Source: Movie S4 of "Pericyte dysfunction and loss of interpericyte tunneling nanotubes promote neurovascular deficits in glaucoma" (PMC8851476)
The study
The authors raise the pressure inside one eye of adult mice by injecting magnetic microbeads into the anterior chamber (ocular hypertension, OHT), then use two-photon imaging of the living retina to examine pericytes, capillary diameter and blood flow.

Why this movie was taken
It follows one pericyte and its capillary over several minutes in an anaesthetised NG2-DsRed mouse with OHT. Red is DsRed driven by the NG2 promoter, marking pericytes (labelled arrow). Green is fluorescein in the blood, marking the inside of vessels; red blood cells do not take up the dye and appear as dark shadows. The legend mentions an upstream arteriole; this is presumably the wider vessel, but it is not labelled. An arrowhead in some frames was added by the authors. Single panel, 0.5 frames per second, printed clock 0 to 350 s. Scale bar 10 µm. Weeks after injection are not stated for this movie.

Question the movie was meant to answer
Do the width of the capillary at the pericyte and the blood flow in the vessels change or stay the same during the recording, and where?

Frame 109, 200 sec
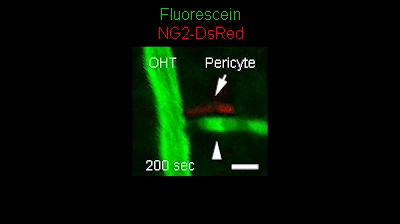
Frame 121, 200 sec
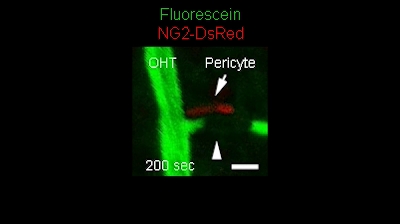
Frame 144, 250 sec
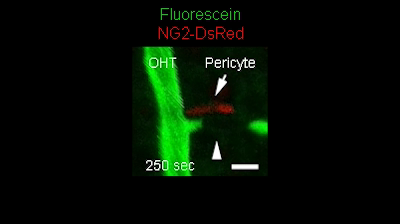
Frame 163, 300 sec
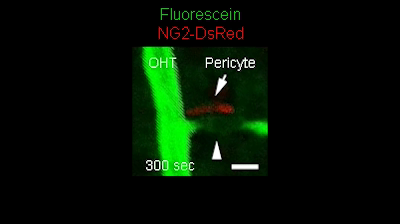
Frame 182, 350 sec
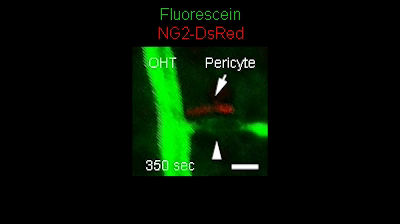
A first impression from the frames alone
The tube under the pericyte reappears at full width while flow is still stopped: loss of dye is not closure of the lumen. In the last images faint dye returns and outlines a lumen about as wide (5 µm or more) as during flow, with a dark pocket inside, yet no red cell shadows cross the plasma downstream. An apparent constriction read from dye at the arrowhead would be false: the dark stretch is best read as cells filling an open tube. This matters because lumen width is often measured from plasma dye, which cannot separate a closed tube from one packed with cells. That the pocket is cells is inference.

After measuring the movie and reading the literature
Blocked capillary looks plugged open, not squeezed shut
In this one retinal capillary, the dark stretch that appears under a pericyte when blood stops keeps a faint outline about as wide as before, so it is more likely a tube plugged with cells than a closed one, although a partial narrowing does develop just downstream.

The test that would settle this, a wall label during the stall, is not in the movie, and one of the three stalls I could examine (S8) shows no outline. What follows is the best reading of one vessel, with a partial repeat.

When flow stops, dye disappears beneath the pericyte at the arrowhead. Is the tube closed, or full of cells? The reader's outline is real, but its history was misread. Between frames 162 and 163 the whole green channel brightens in one step and shifts by about a pixel, so much of the apparent return is a change of gain, focus or dye level. After removing the background change, a band of 10-13 pixels (about 4-5 µm) remains, against 12.8 in flow. Weaker rails at similar spacing precede the step, the upper one confounded by the red overlay. In S3, rails appear at 3 of 3 positions and follow the local flow width, and the same stretch later refills. S8 has none at 2 of 2 positions. So 2 of 3 stalls show an outline. S1 and S2 contain no long stall, and no sham stall exists to compare.

Cells plugging an open tube is therefore the better reading for S4. The cells themselves are inferred, and their type is unknown.

Constriction is not false, however. About 2-6 µm past the soma, plasma width falls from 11.9 to 10.15 pixels before flow stops and to about 7 later, while slightly farther on it does not fall; twelve block medians of the width ratio fall from 0.98 to 0.74. Dark material then comes to rest with its far edge in that segment. This is one event: that the waist caught the plug, or that this pericyte made the waist, is untested. Against it, background brightness, texture and arteriole width also drift before the stall, and the red layer behaves as a still image, so slow focus drift or tilt remains a serious rival.

The authors already write that constriction makes red cells stall. Fig 1I shows the hollow outline at 120 s without comment, and Fig S1D shows lectin-outlined narrowing ex vivo, which supports constriction in general but not the state during a stall. The nearest paper I opened, PMC11537984, has cells lodging at narrowed pericyte sites in brain; PMC6701129 has retinal stalls after ischaemia and warns that column width is not wall width. This is a new case of a known kind. What remains new is the visible outline in ocular hypertension and one time course of narrowing before the block.

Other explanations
1. Lumen collapsed under the pericyte (about 0.12). For: near-background dark level; S8's gap has no rails; Fig S1D shows, with lectin as wall label, a narrowed capillary beside a DsRed soma ex vivo. Against: outline at near flow width; full-width filling at frame 116; plasma under the soma only 0-10% narrower at frames 117-119.
2. Outline is out-of-focus or extravascular dye or display change (about 0.18 as whole cause; certain contributor). For: one-frame step and shift. Against: band exceeds background map with wall-like borders; rails before the step; S3 rails with no such step in the averaged frames.
3. Authors' reading, partial pericyte constriction plus stalled red cells: compatible. The waist measured here is about 2-6 µm past the soma's end, 1 of 1 vessel; fine processes there could still belong to the pericyte.
4. Tapered plasma end is a cell face. Possible after frame 121; frames 105-120 show a waist with bright plasma on both sides.
5. Slow focus drift or vessel tilt makes the waist (about 0.3). For: background and arteriole drift, no red focus control. Against: x=260-264 does not narrow.
6. Leukocyte rather than red cells: a 9 µm pocket would fit; undecided.

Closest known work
Nearest: PMC11537984 (Korte 2024, passages opened): brain capillaries narrowed at pericyte somata are blocked by neutrophils, monocytes or red cells; lumen outlined by Texas Red or NG2-DsRed processes; stalled blood seen as shadows in plasma dye. Same: cells plugging a narrowed, non-closed lumen. Differs: brain, Alzheimer model.
PMC6701129 (2019, passages opened): retinal pericyte constriction after ischaemia stalls erythrocytes with normal upstream arteriole flow; says erythrocyte-column width is smaller than wall-to-wall width. Differs: ischaemia, AOSLO.
PMC10953087 (passages opened): about 30% constriction should not by itself stop flow, but cells lodge there.
PMC8754422 (passages opened): review of stalls by leukocytes or constricted pericytes.
Abstracts only: PMC8962364, PMC5705208, PMC13334891.
Left as new: a visible full-width outline during the stall in ocular hypertension (2 of 3 stalls), and one time course of a waist forming before the block.

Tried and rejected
Gradual dye return from frame 156: rejected. Red channel as focus or shape control: rejected. Single-threshold late widths of 15-18 px: rejected as inflated by uneven background. Widths at x=216-220: arrowhead contaminates the baseline. Waist explained by brighter dye: early width at x=244 falls as intensity rises (rho -0.43), but the nine brightest early frames still measure 11.6 px against 10.4 later. Arteriole and background as proof of stable focus: failed, they drift. First dark-run test on S1 and S2: invalid, it sampled printed digits; redone with S3 as positive control. Some S1 sample points lie off the vessel (their 15-84-frame runs are ignored). Near-duplicate frames were removed from the trends. A check failed.

